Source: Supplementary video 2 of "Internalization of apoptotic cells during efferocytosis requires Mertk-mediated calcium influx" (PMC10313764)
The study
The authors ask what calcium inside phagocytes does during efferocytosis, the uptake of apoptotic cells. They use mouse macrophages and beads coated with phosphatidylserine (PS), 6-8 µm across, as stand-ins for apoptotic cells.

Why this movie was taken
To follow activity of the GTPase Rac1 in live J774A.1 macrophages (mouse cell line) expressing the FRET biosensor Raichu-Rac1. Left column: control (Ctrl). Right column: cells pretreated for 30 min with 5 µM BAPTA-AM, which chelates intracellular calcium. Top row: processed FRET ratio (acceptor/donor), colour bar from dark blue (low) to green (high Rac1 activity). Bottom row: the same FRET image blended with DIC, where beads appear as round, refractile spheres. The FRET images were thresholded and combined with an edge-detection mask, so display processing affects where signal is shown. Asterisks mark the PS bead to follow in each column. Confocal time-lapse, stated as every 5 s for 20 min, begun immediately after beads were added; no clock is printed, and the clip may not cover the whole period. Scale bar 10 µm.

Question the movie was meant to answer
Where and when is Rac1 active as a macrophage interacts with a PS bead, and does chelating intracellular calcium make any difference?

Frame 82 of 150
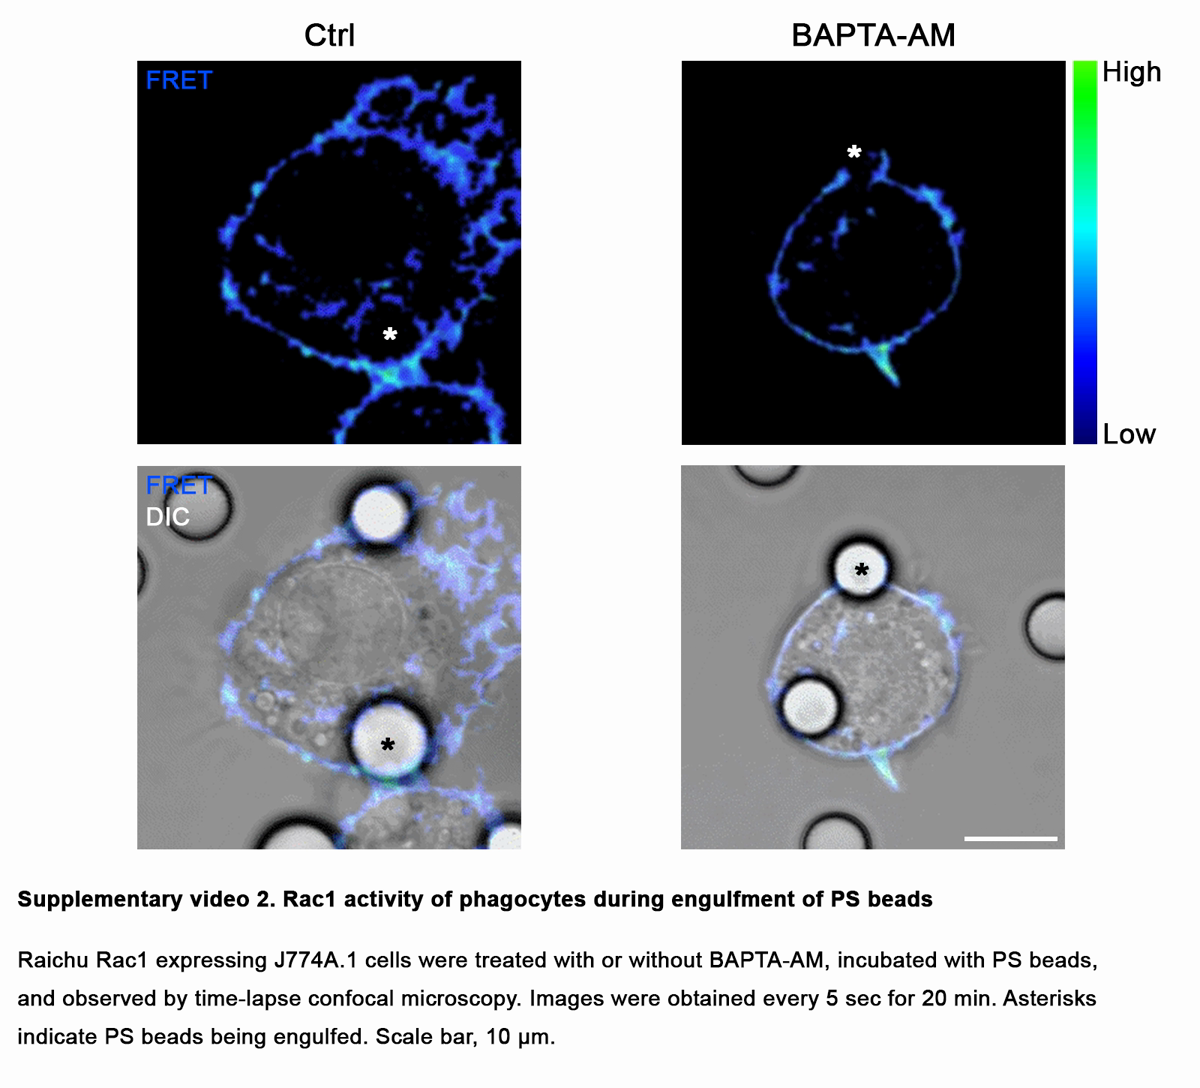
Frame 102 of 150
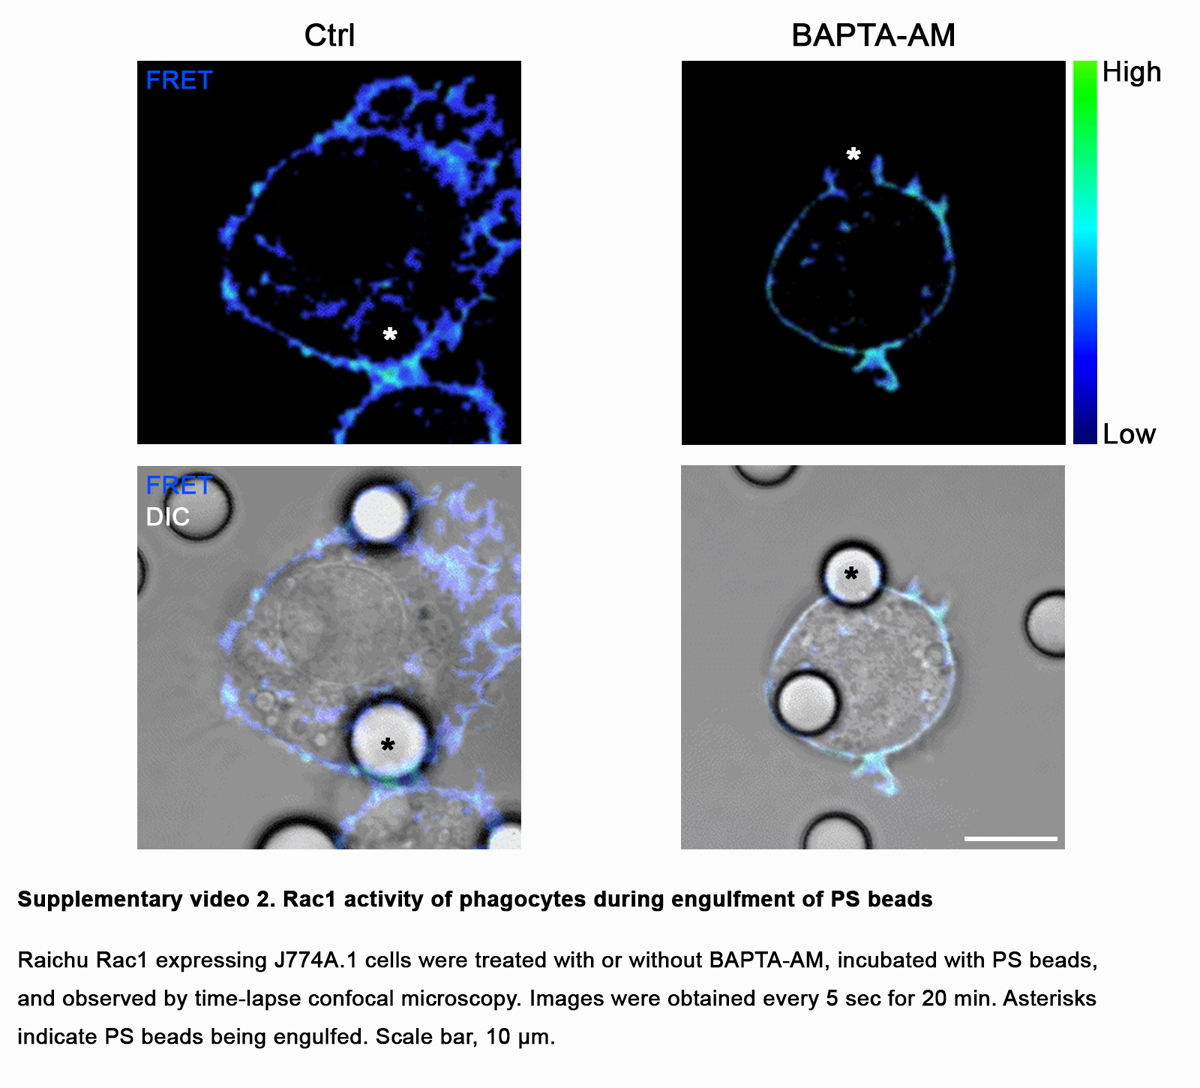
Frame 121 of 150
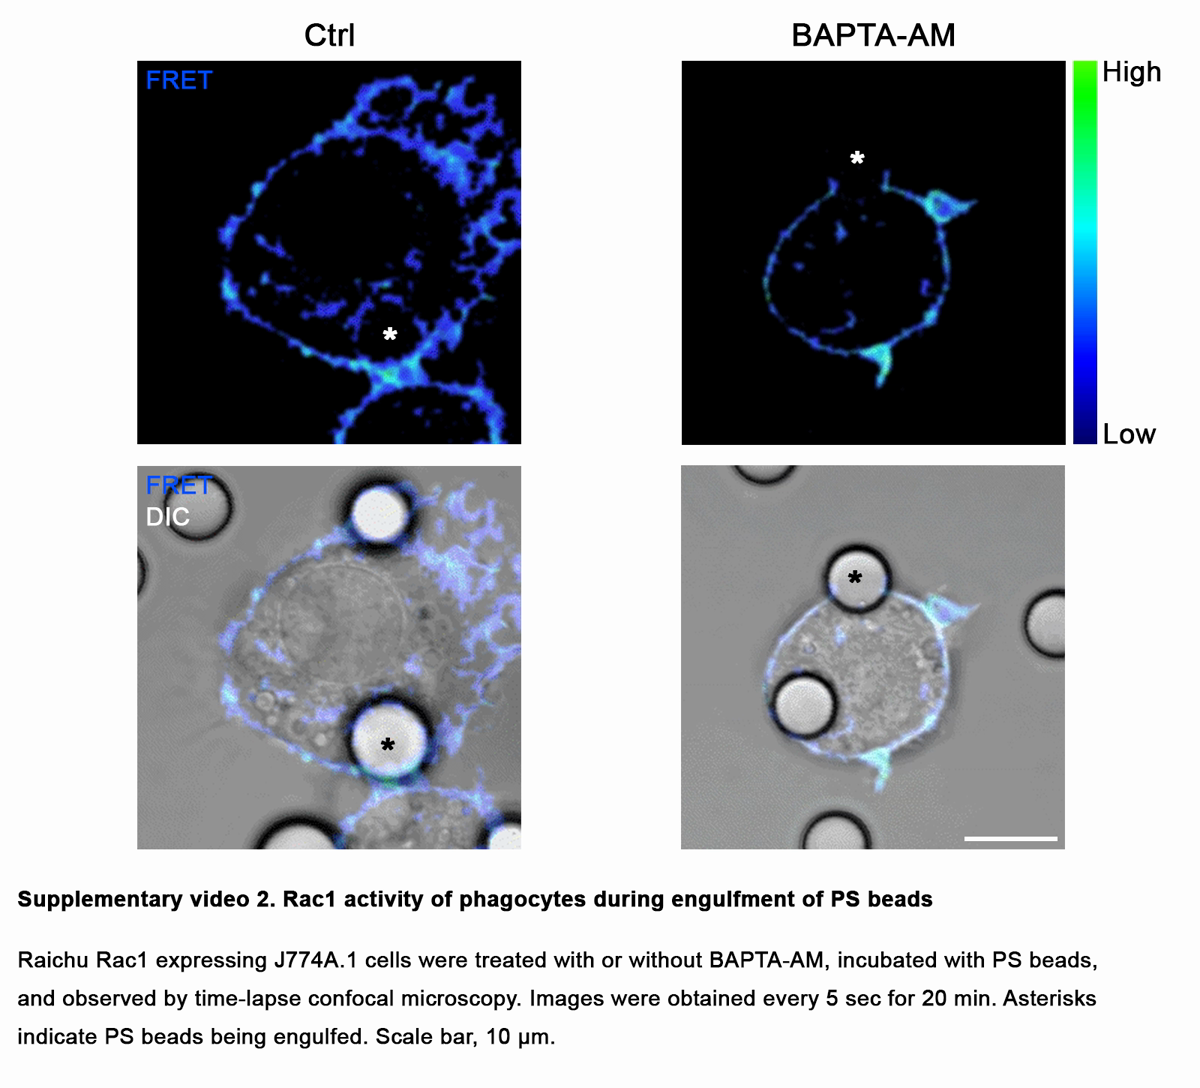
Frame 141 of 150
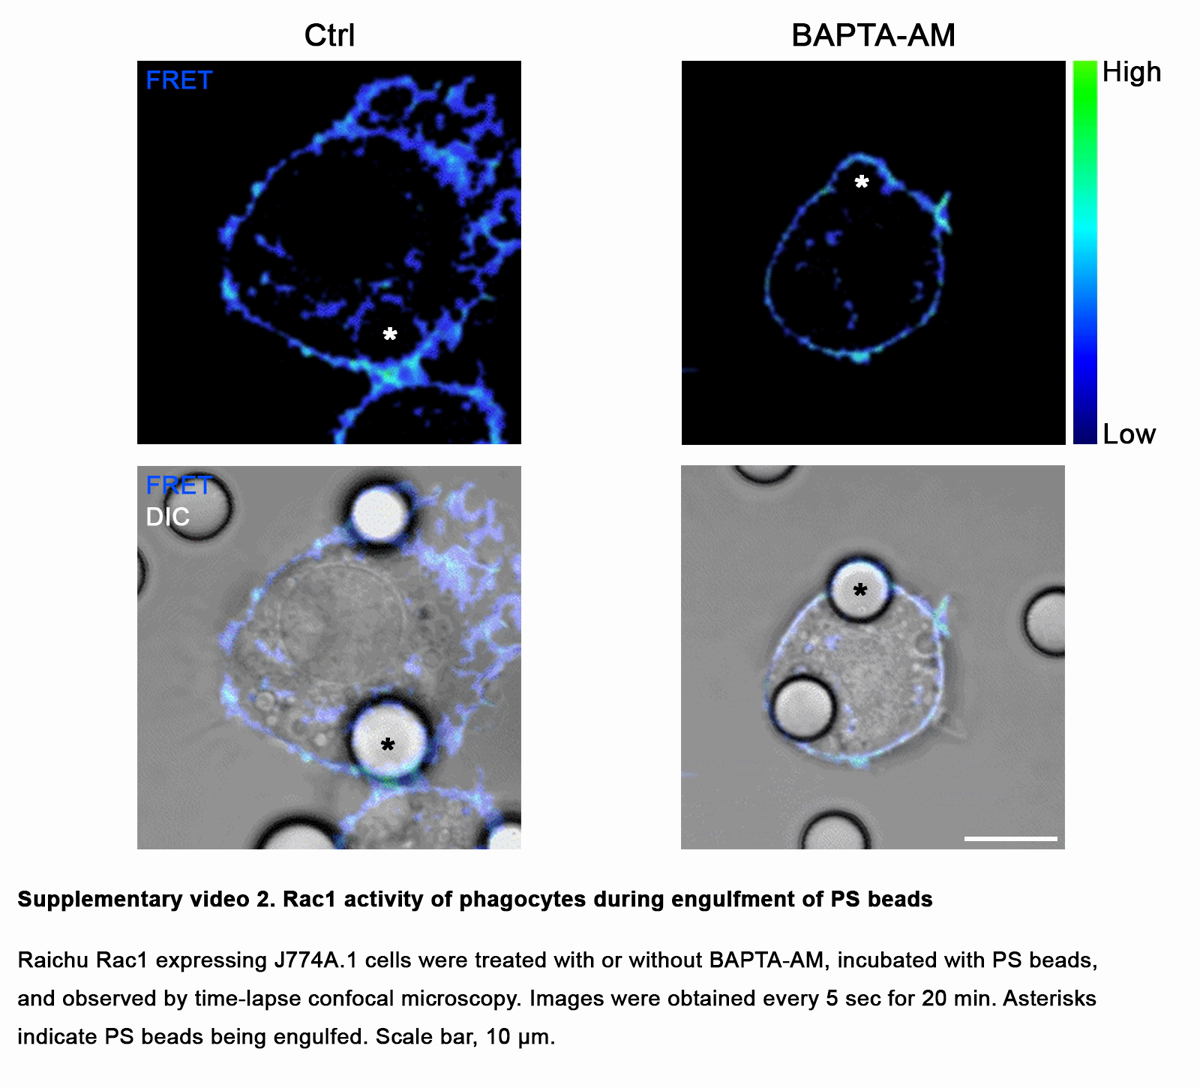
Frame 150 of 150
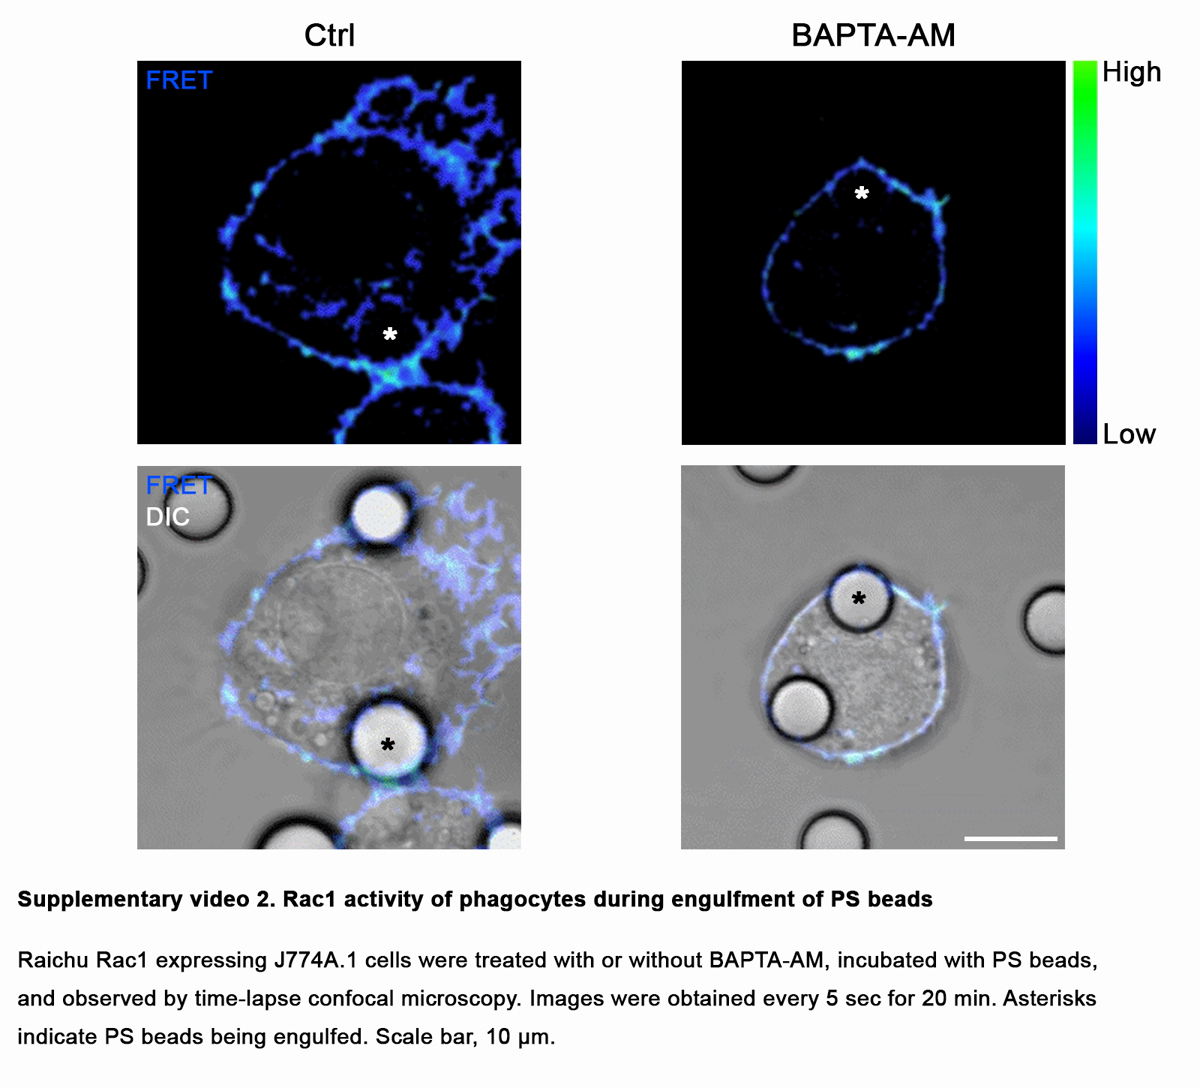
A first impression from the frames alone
A long-stalled cup closes in a switch-like step, with Rac1 signal highest once the arms have joined. Two short, low-activity arms flank the bead for tens of frames, then become a continuous, more active arch within a few images. Gradual weakening of the cup by calcium chelation would predict slow advance instead. Inference: enclosure may need a threshold, such as receptor engagement, passage of the bead's widest part, or recovery of calcium signalling, with Rac1 amplification following membrane joining. The thin arms may be under-displayed, so the order of Rac1 rise and extension is uncertain.

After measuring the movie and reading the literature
One stalled cup suddenly sweeps over its bead
In one calcium-depleted macrophage, short arms hovered beside a bead for about twenty distinct images and then a loose sheet, led from one side, covered it within three image steps; why it did so is untested, and a Rac1 rise caused by the closing is not shown.

What could not be tested comes first. Deciding why this cup waited and then closed needs raw FRET channels, depth, calcium imaging and many cells. I have one closure in one cell, in one processed plane, and no remaining calls.

The event is nevertheless visible. Every third frame is a duplicate, so I count distinct images. From frame 93 to 121 the gap between arm tips stayed between 138 and 179 degrees with no net advance. It then went 179, 146, 120, zero in three image steps. DIC, which bypasses the FRET mask, shows a sheet at upper left at frames 123 and 124 and over the top at 126. The arch is loose at first and tightens by about 1.3 um before the bead moves in. There is no focus jump then.

The evidence has holes. Membrane pressed to the bead would be hidden by its dark rim. A faint arc may be present at frame 121, and unresolved speckle appears over the top at about frames 97 and 108-115. So slow hidden growth is not excluded.

I lean towards repeated attempts, one succeeding, at about 45%. The only candidate failed attempt, at frames 81-84, is doubtful: it coincides with the start of focus drift, depends on threshold at frame 79, and the arm tip afterwards fluctuates rather than steadily withdrawing. A threshold switch remains possible; so does a 3D cup coming into view.

Fast final wrapping may be ordinary: one control cell in Figure 1H closes between panels 20 s apart. One BAPTA bead in video 5 also waits and is then wrapped, by eye, but over some four 20 s images, and several neighbours were not seen wrapped. I claim nothing for BAPTA cells in general.

Rac1 amplification after joining came out mostly against. Arch colour relative to the cell averages 1.03 against 0.92 before, with a maximum of 1.19 at frame 133. But earlier arms reached 1.02 and 1.00, the still-gapped arch was already 1.04, and the value was 0.94 at frame 136. Arm and cell colours vary together, other protrusions stay higher, and images were normalised, masked and blurred.

The source shows this cell's arms and arch in Supplementary Fig. 3A, plots only whole-cell FRET, and reports the delay. The nearest other opened paper finds Rac1 falling before sealing and fluctuating with membrane motion. What is new is the image-by-image description of one event.

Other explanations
1. 3D cup growing out of plane or tight to the bead and entering view at f126 (about 25%). For: one optical plane; bead rim hides tight membrane; early faint DIC speckle; slow focus drift. Against: no focus jump at f121-127 (bead core 183-190, f118-130) and DIC shows the sheet moving from left to top over successive images.

2. Threshold switch: half-closure, receptor engagement or calcium recovery (about 25%). For: long hold near the equator, then fast completion. Against: an arm beyond the equator at f81 withdrew, but this is only weak evidence as above. No calcium readout, so calcium recovery cannot be judged.

3. Pure display artefact for the shape change (about 5%). Mask lags DIC by one or two images, but DIC shows the sheet independently.

Rac1 rise, judged separately: display normalisation, thickness and masking at least as likely as true local increase (55:45). Amplification following joining: came out against, since f126 before full continuity and some earlier arms already matched the arch.

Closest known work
Nearest: PMC10313764 (source, opened). Same cell, arms and arch in Supp. Fig. 3A and the same delay. Left as new: only the image-by-image count for this one event (hold, three-image closure, left lead, loose arch tightening).

PMC5380344 (opened in passages): Raichu-Rac1 FRET in L/Stab-2 cells engulfing PS-exposing targets. Rac1 around the target starts falling about 5 min before sealing and fluctuates with membrane motion; RhoA rises before closure (n=10 engulfment events for RhoA). Same: biosensor and PS-driven uptake. Differs: no calcium chelation, other cell, and no described sudden cover. Its motion-linked Rac1 fluctuation could explain a small rise in a moving arch.

Not opened, abstract openings only: PMC13061334, PMC2991294 (cup models), PMC7948798 (ruffles, cups and sinking).

Recalled leads not retrieved by search and so untested: van Zon 2009 (cups stall or complete), Richards & Endres 2014 (two stages), Dewitt & Hallett 2002 (calcium-linked acceleration). The 'known kind' label for stop-and-go cups rests partly on these.

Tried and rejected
Spliced frames or a focus jump as cause of the step: regular duplicates only, no jump at f121-127, though slow focus drift exists from about f82. Slow hidden growth: not seen beyond the rim at upper left before f123, but not excluded under the rim or given faint earlier speckle. Rac1 peak at f137 as arch-specific: at f136 the whole cell shifts and exceeds the arch. Absolute decoding by colour bar: residuals too large, so G/(G+B) was used, which is not the true ratio. An offset crop was corrected. Seconds: stamps and image count disagree.

